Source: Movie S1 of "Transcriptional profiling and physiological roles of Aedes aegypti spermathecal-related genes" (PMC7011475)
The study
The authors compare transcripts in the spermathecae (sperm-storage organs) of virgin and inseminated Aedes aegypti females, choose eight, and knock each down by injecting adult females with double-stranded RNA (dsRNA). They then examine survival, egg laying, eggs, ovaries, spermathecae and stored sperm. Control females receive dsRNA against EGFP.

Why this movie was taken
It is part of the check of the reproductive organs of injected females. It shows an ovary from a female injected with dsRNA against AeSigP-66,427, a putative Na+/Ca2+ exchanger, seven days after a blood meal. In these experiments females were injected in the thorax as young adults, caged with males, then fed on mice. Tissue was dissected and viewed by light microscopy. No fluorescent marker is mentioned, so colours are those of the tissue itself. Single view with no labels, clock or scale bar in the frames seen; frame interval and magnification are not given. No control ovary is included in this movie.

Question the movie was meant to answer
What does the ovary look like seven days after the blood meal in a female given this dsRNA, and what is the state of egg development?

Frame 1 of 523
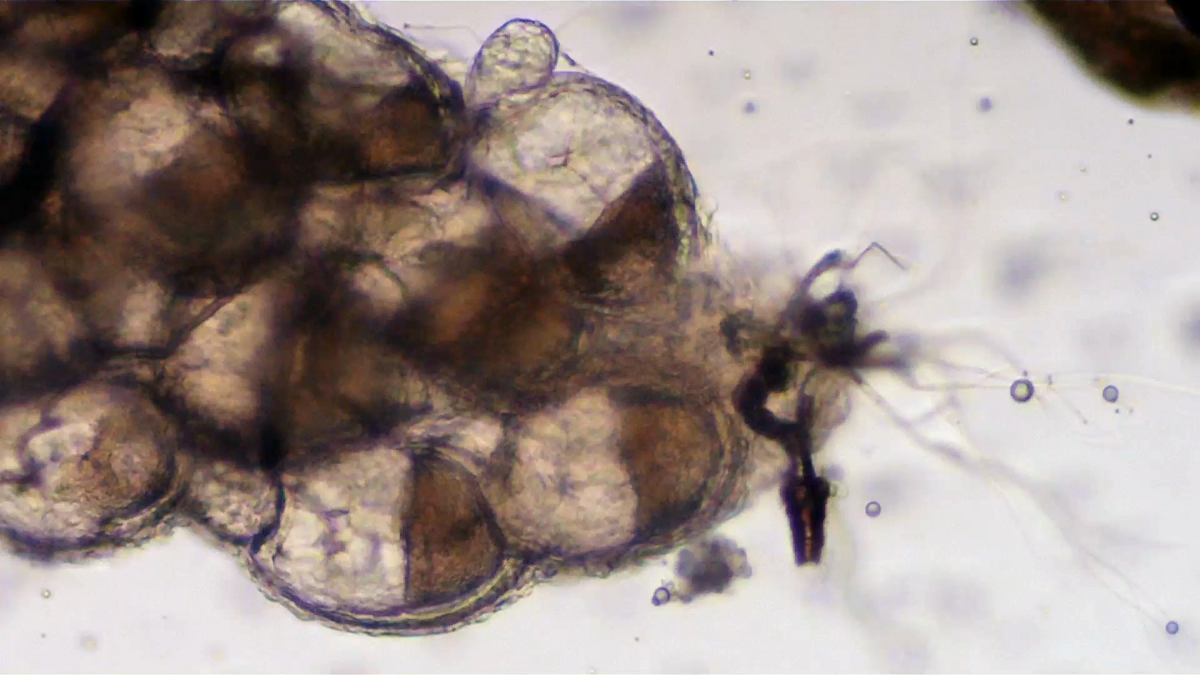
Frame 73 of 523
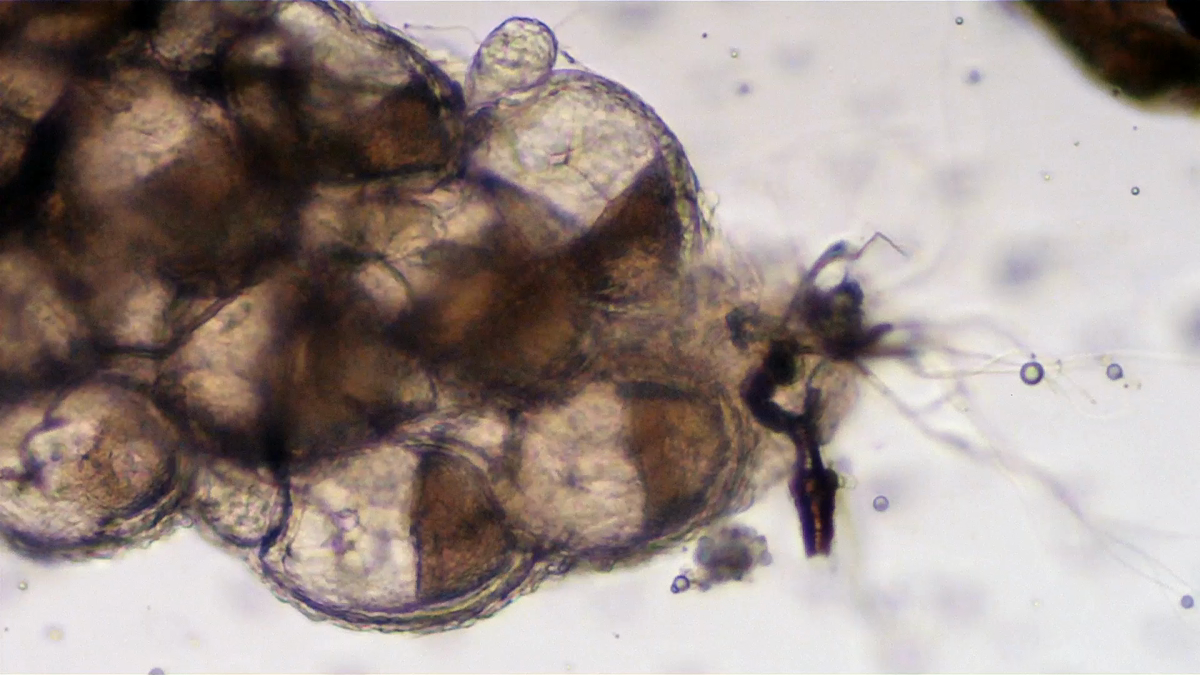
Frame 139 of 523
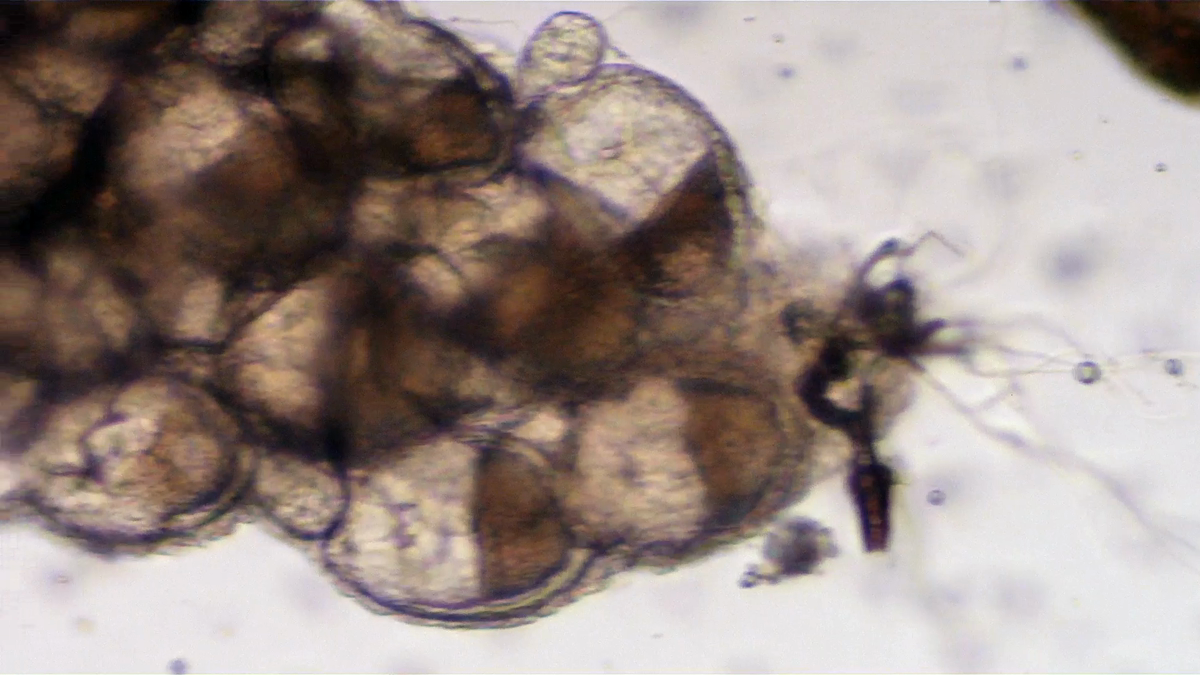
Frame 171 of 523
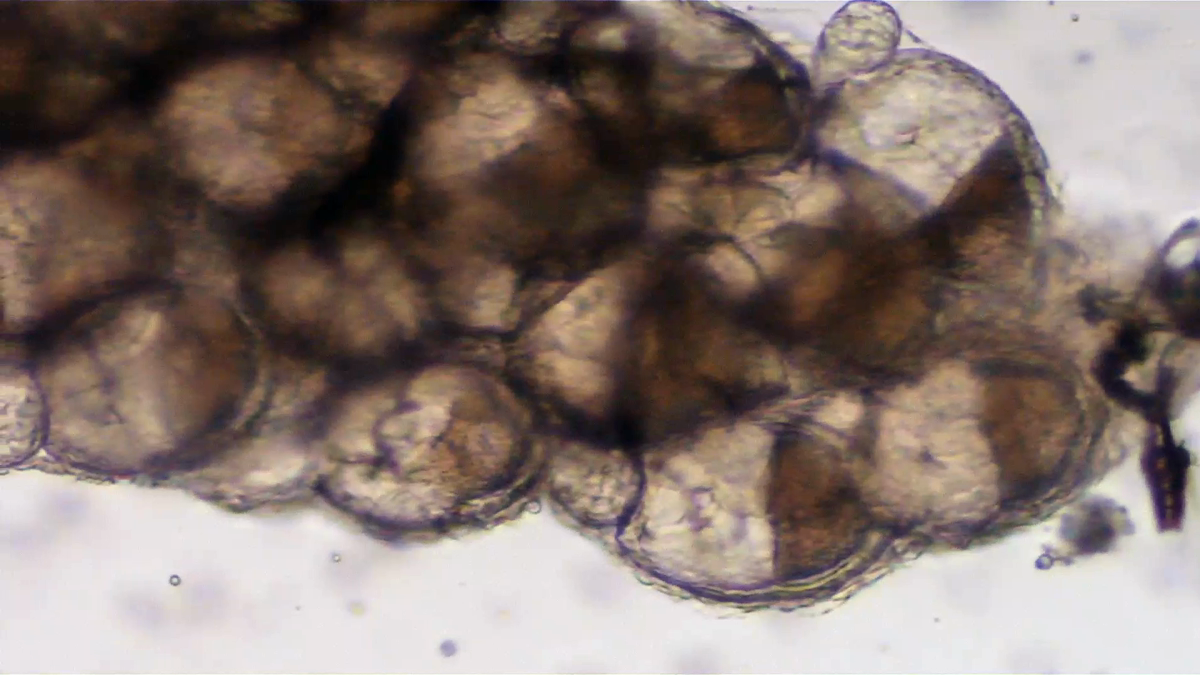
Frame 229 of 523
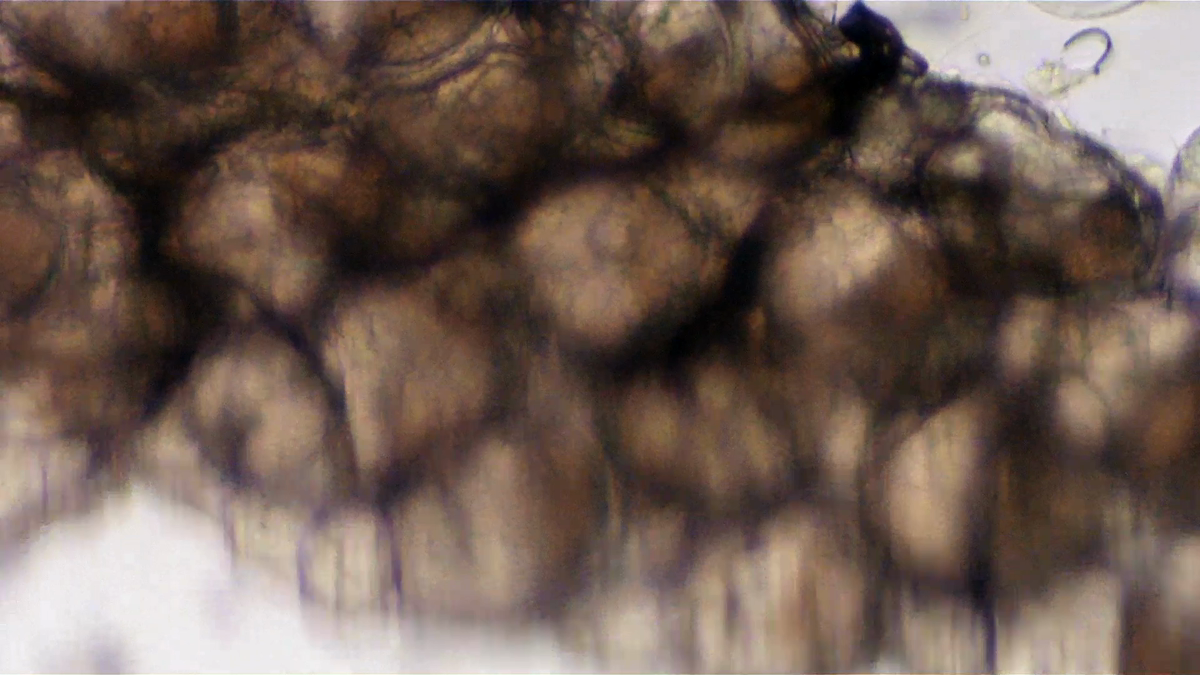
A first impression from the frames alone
Follicles hold partly filled oocytes and intact nurse-cell compartments seven days after blood. Seen: rounded follicles with a granular yolky oocyte and a sharply bounded translucent compartment in every readable region, and no elongated chorion-covered egg. Known: after a full blood meal, nurse cells normally degenerate and a mature egg forms within about three days. Inference: yolk deposition began and then stopped without the follicle collapsing, so growth arrest may be separated from resorption. If the exchanger matters, disturbed calcium could block yolk endocytosis or the late emptying and death of nurse cells. A later egg batch or a poor blood meal could look the same.

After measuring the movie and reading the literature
Small mosquito egg chambers; start-and-stop not shown
Seven days after a blood meal, all eight measurable egg chambers in one gene-knockdown mosquito ovary are still at an early stage seen before feeding or in the first hours after it, so one cannot tell whether yolk filling never began or stopped very early.

The tests that would decide this cannot be run: there is no control ovary, feeding or laying record, yolk stain or ovary knockdown measurement for this female.

In a mosquito ovary each follicle holds an oocyte and a cluster of nurse cells that feed it. Before a blood meal the follicles wait in a resting state. After blood the oocyte takes up yolk, outgrows the nurse cells within about a day, and the nurse cells then die. The movie pans over one ovary from a female given dsRNA against a putative Na+/Ca2+ exchanger, seven days after blood.

The picture described by the first reader is there. The readable follicles are rounded, with a pale nurse compartment and a brown granular oocyte meeting at a sharp line, and no elongated, shelled egg is visible. The interior is too dark to stage. In 8 of 8 clear follicles, chosen for readability, the oocyte takes 36-45% of the length, mean 41%. A published scheme places >20-45% in stage IIb; nearly all its control follicles exceed 50% by 18-24 h after blood. So these eight have not entered the main period of yolk growth, and none shows the large oocyte with surviving nurse cells that late nurse-cell failure predicts.

Whether growth ever began is open. Dark granules do not prove blood-derived yolk, since follicles gather lipid before blood, and a rough scale borrowed from another female gives unfed-like lengths of 75-120 um. But one comparison goes the other way: in the staging paper 79% of unfed control follicles were at the earlier IIa and only 20% at IIb, whereas IIb dominated 8 h after blood. All eight here are upper IIb, and one is within measuring error of the next stage. A brief start followed by a stop therefore remains possible. A poor meal, or new follicles after an unnoticed first batch, would also look like this.

The authors report engorged females, faecal stains, no eggs by day 5, and thin day-3 ovaries beside full dsEGFP ovaries. That favours failure to develop after blood in the group. The four other movies show only spermathecae.

The paper already gives the main point: it titles the movie 'Ovary (not developed)' and discusses calcium-dependent yolk uptake and poor use of the meal. Ovaries failing to grow after blood are known for other knockdowns and diets. What is added is a stage for eight follicles in one female. The role of the exchanger is untested.

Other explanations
(1) First reader: growth began after blood, then stopped without collapse. For: 8 of 8 follicles are upper IIb, more like 8 h after blood than most unfed controls. Against: 0 of 8 reach 0.5, length is no greater than unfed on the rough scale, and yolk was not tested. About 25% for a very early stop; below 5% for a mid-yolk stop. (2) Second-cycle follicles after a finished first batch. For: secondary follicles begin previtellogenic growth from 48 h after blood (PMC7485974). Against: the group laid no eggs by day 5 and had thin ovaries at day 3; this female's record is not given. About 10-15%. This is a rival on history and overlaps with rest. (3) Failed or poor blood meal. For: diets that cannot support vitellogenesis leave ovaries undeveloped (PMC4435475). Against: engorged females were selected and pigmented faeces were seen. About 15%; overlaps with rest. (4) Atresia. Against: sharp boundaries and intact pale compartments in 8 of 8 measured follicles; dark interior spots were not read, and no cell-death stain exists. About 5-10% as the general state; PMC7485974 describes atretic follicles as small with poor oocyte occupancy, which a morphology check alone does not rule out. (5) Late failure of nurse-cell death. It needs large oocytes with retained nurse cells, as in pyriproxyfen IIIb* follicles (about 90%): 0 of 8. Below 3%.

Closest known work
Nearest: PMC7011475 (opened), the source, which states the same phenotype as an undeveloped ovary. Left as new: only an oocyte proportion (0.36-0.45 in 8 follicles of one ovary). PMC7485974 (opened): Ae. aegypti staging by occupancy; the same IIb range is a minority (20%) of unfed controls at 120 h and most follicles at 8 h after blood; its arrested pyriproxyfen follicles differ, stalling at III or IIIb* (>50-90%). PMC3458863 (opened): HR3 knockdown leaves many second-cycle ovaries at 24 h after blood near resting length (100-120 um); different gene, cycle and day. PMC10889338 (opened): P1 dsRNA arrests egg development after blood; different gene, no follicle stage in the passages read. PMC4435475 (opened): blood fractions that do not support vitellogenesis leave ovaries undeveloped at 72 h; dietary cause. PMC9862990 (opened): Na+/K+ ATPase beta 2 knockdown reduces clutch without altering ovary or follicle size. PMC8099868 (opened): lipid loading and 100 um follicles before blood. Searches for exchanger knockdown and insect oocytes and for this transcript showed no other ovary study by title or abstract.

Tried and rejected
First tracking script failed on a library argument and was rerun. Looked for ovary tissue in the four other movies as a control: none. Spermathecal movies as a direct length scale were rejected because magnification differs between and within movies. PMC9409236 was searched for secondary-follicle separation as a sign of an ecdysone response: no match, so the small round bodies are not used as evidence. Withdrawn on checking: the firm statement that the follicles are resting rather than stopped, because most unfed controls in the staging paper are at the earlier IIa.

